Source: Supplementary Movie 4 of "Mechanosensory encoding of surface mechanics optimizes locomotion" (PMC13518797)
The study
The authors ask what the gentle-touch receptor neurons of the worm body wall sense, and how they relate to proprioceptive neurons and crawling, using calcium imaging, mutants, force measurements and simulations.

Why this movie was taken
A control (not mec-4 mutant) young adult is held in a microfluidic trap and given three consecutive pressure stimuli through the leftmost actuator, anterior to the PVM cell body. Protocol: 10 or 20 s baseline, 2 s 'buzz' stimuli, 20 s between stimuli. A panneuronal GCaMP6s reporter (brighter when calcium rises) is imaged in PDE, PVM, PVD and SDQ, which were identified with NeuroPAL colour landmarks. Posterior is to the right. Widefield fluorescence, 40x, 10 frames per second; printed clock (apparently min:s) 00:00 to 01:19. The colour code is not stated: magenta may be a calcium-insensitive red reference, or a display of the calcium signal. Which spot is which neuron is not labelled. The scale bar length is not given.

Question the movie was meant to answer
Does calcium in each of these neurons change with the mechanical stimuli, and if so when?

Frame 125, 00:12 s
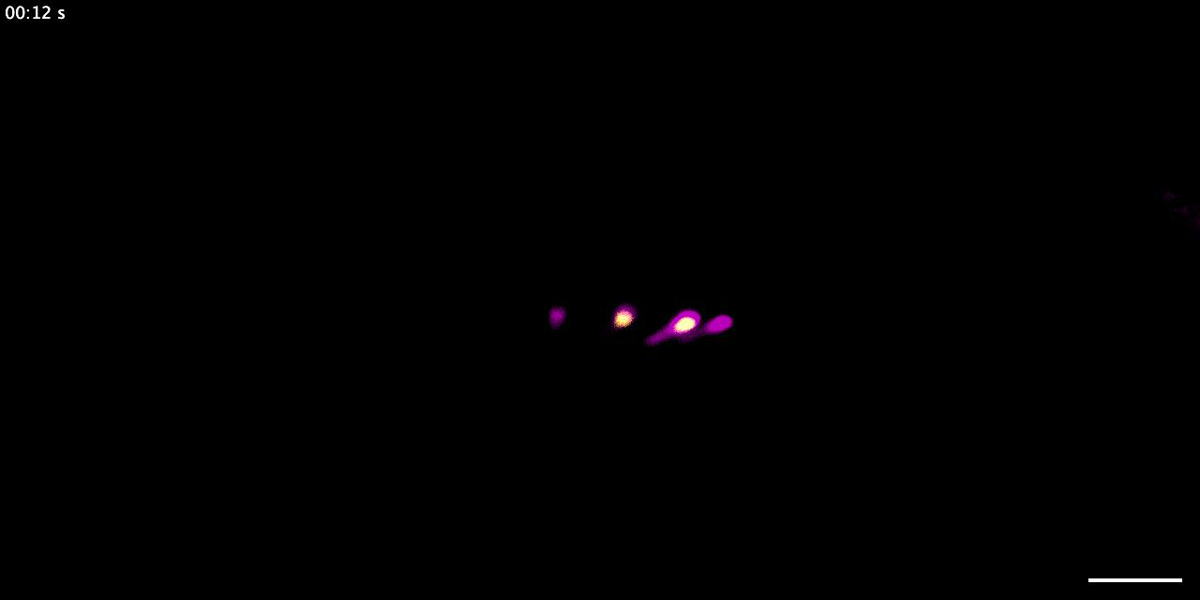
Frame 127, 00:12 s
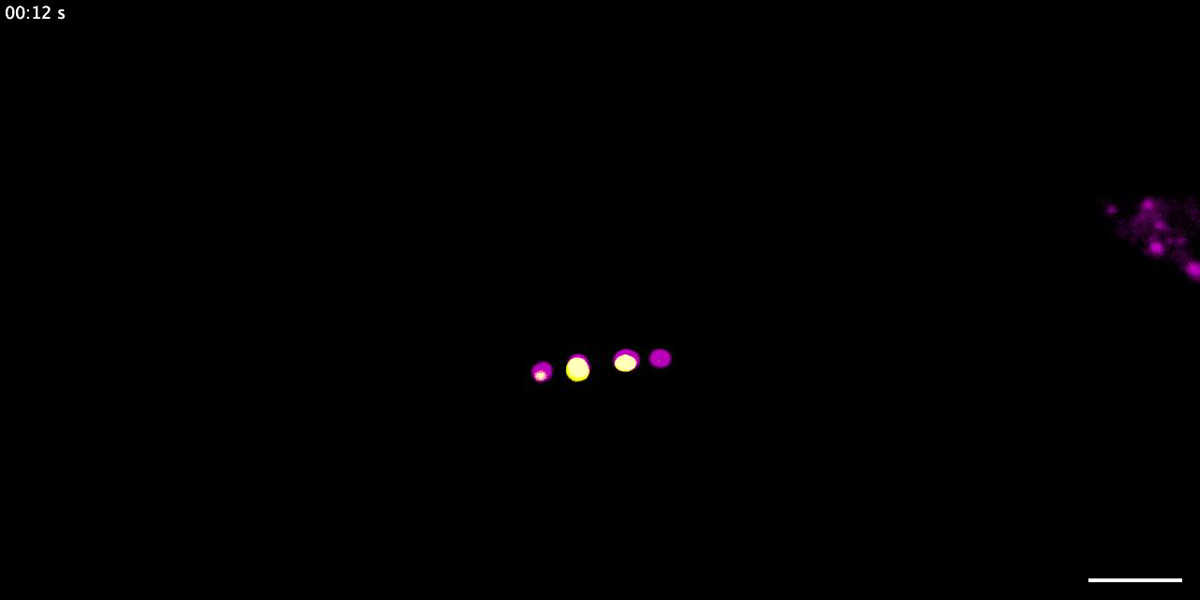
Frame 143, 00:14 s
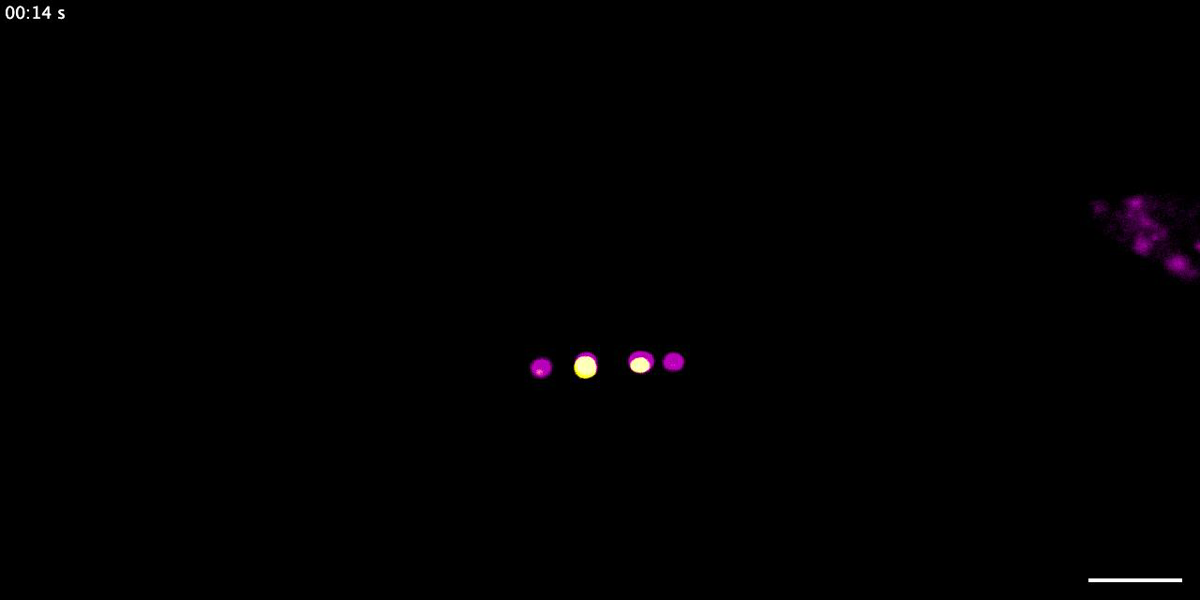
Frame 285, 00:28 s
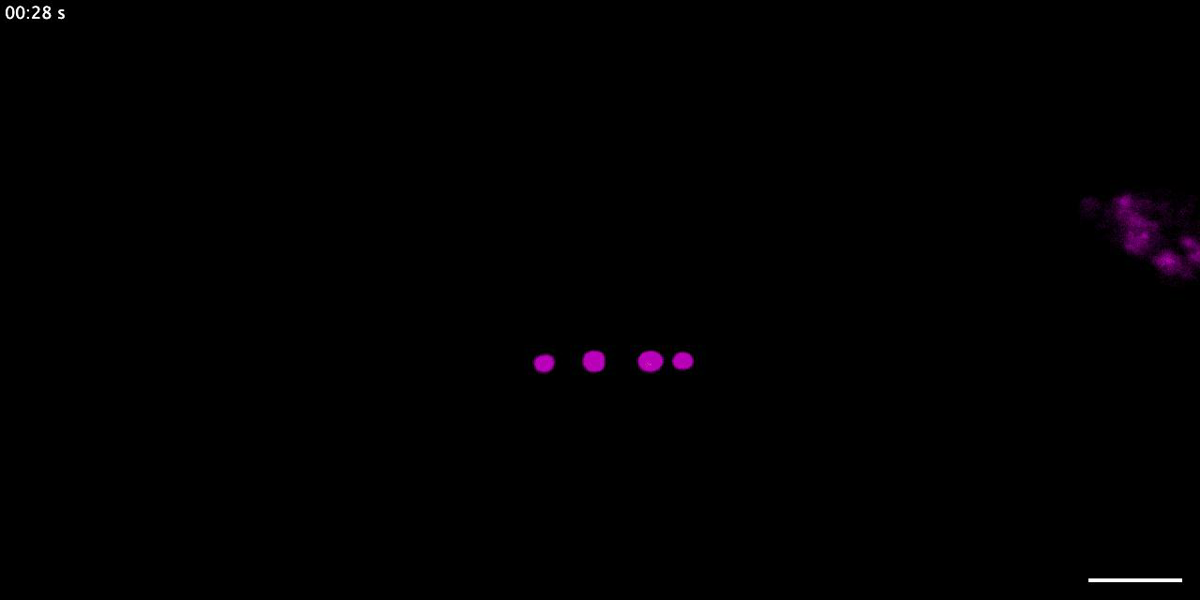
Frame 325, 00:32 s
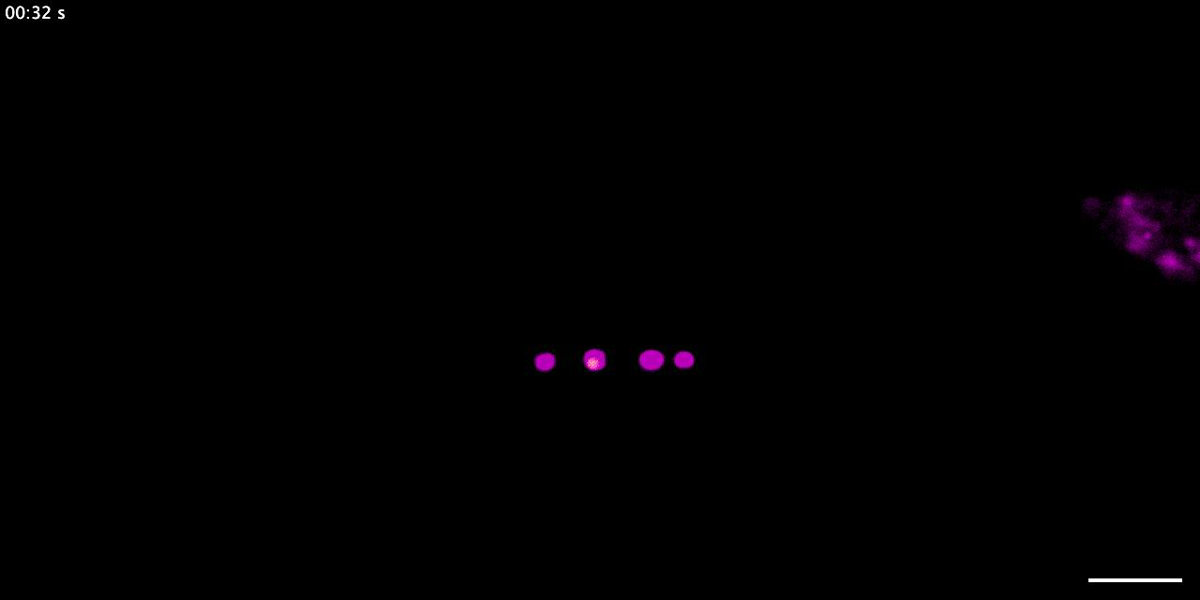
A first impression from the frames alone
The second neuron's calcium seems to track shortening of the body wall just anterior to it, both after presses and between them. The notes link only the 31 and 50 s rises to a closing of the first gap. The contact sheets suggest a broader relation. By eye (about one close-up pixel of error), the first gap rests near 57-59, drops to about 41, 44 and 46 at the three releases, then re-opens over seconds. The overshoot appears to lessen with each press, and the second neuron's bright area and clearance time (about 14, 10 and 9 s) fall in the same order. After each release its calcium reaches baseline roughly when the gap is back near 56-57. The two unprompted rises came around dips to about 55. One explanation could cover all of this: the cell is held active while local tissue is shortened, as a proprioceptor would be, so its long 'decay' is partly continued drive and its 'habituation' partly a smaller mechanical overshoot. Against this, it also brightened at 11 s while the gap was stretched, and near 29-30 s the gap was already short before any rise. Both quantities relax smoothly, so they could correlate by chance.

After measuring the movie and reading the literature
Second neuron's calcium does not follow tissue shortening
In one worm pressed three times, the second neuron's slow calcium decline could not be predicted from how far the tissue in front of it was still shortened, although two small unprompted calcium rises did come with small body movements.

The experiment that would settle this, slow compression without a buzz, cannot be run here; everything below is one animal and three presses.

A pneumatic press stretches the tissue between these neurons; on release it springs past its resting length and creeps back. The first reader saw that the second neuron stays bright while the tissue before it is short, and proposed that shortening keeps it active.

The ingredients are real. The first gap falls to 37, 39 and 41 px just after release, from 50-52 at rest, and calcium peak and clearance time (13.8, 10.2, 8.4 s) decline in the same order. Two unprompted rises occur in this cell alone, with an unchanged reference signal.

The tracking claim fails its main test. A decay model with strain did not reliably predict held-out presses: much worse for press 1 (error 35.6 against 9.6), slightly better for the other two (21.7 against 24.4; 20.7 against 22.2). The same test recovered synthetic strain-driven calcium in three of three. Presses 1 and 2 share one gap course from 1 s, yet calcium differs by 28% then and 44% at 6 s. Eight seconds after press 3 the tissue is shorter than after press 2, but calcium is lower. In the one press with the cell in focus, calcium was already rising during stretch.

Some measurements favour the reader. The resting gap dropped 2 px after press 1; measured from each previous rest, shortening at 1 s is 8.1, 6.0 and 5.2 px, matching the calcium order, although a model using this did no better. After presses 2 and 3 calcium shows a short plateau, and strain fits those presses well individually, with unlike coefficients. A brief extra drive at release is therefore not excluded.

The simplest account is a mechanically evoked response that weakens with repetition and decays slowly, beside independent tissue recovery (about 0.75). The source paper plots this shape for PDE, with average peaks near 8, 6.7 and 4.7. The cell may be PDE, as it lags the third by about 0.2 s; this is inference. The paper's Fig. 4 could not be opened. An earlier chip study reports declining touch-neuron responses to repeated presses.

The unprompted rises accompany small movements in two of two cases, but with lags of 2.6 and 0.4 s; a third dip, at 64 s, has no rise, and a shift test gives p = 0.15. They are a lead only. The green display is thresholded and clipped. The printed 'pressure on' label, at 20-22 s, matches no press.

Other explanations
1. Sustained drive by local shortening throughout the decay (the reader's): about 0.1. For: matching order in 3 of 3, plateau in 2 of 3. Against: held-out fits, press 3 vs 2 reversal, rise during stretch.
2. Brief extra drive at release or early rebound, then free decay: about 0.3, may add to the best explanation. For: plateau in 2 of 3. Against: plateau absent in press 1. N2 is defocused in presses 2 and 3 (reference peak falls from about 195 to about 120 and 70), so its rise is hidden.
3. Shortening acting through a resting length that adapts (set-point shift of 2 px after press 1): about 0.1. Order fits; held-out rest-relative model does not, and calcium clears after press 1 with the gap 2 px short.
4. Self-movement evokes N2, unprompted rises only: about 0.4. For: 2 of 2 quiet-period rises accompany body-tilt waves. Against: first dip at 28.6-29.8 s is silent until 30.8 s; the 64 s dip gives no rise; at 0-0.6 s calcium falls while the gap shortens; circular shift p = 0.15 (gap), 0.13 (tilt). Common motor drive is equally possible.
5. Focus or display: hides signals during presses and sharpens the jump at release; does not explain the unprompted rises. Threshold and ceiling make areas non-linear, so no decay constants are given.
6. Chance order over 3 presses: 1 in 6.

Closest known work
Nearest: PMC13518797 (opened, source): same declining, slowly decaying mechanical response in PDE, N = 13 control animals; no strain measure in passages read.
PMC5575793 (opened, passages; pneumatic chip): PVD soma responses, and AVM responses that decline over presses 3 min apart; other cells or intervals, no inter-soma gap.
PMC5370180 (opened, passages): TRP-4, called a stretch receptor, is in PDE and DVA; plausibility only.
PMC5885276 (opening only): larval chip.
Left as new: only the negative strain test in 1 animal and 2 unprompted rises. Searches returned no paper testing calcium against inter-soma strain in these cells; this is a limited search.

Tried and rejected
Lagged correlation in 4 quiet windows: strong in the 2 that contain a rise (0.93 at 2.6 s, 0.94 at 0.4 s), not in the other 2. Detrended residuals during recovery: no consistent relation. Strain models with fixed or own rest, first or second gap, with or without 0.4 s lag: no model helped in all 3 held-out presses; second gap 9.4 vs 9.6, 24.4 vs 24.4, 38.7 vs 22.2; N3 no gain. Tilt: p = 0.13. Movie 5: unsuitable. 13 frames failed tracking, all in presses 2 and 3, examined by local maxima. Not possible here: full 10 Hz, raw intensities, more animals, mutants, imposed slow compression.

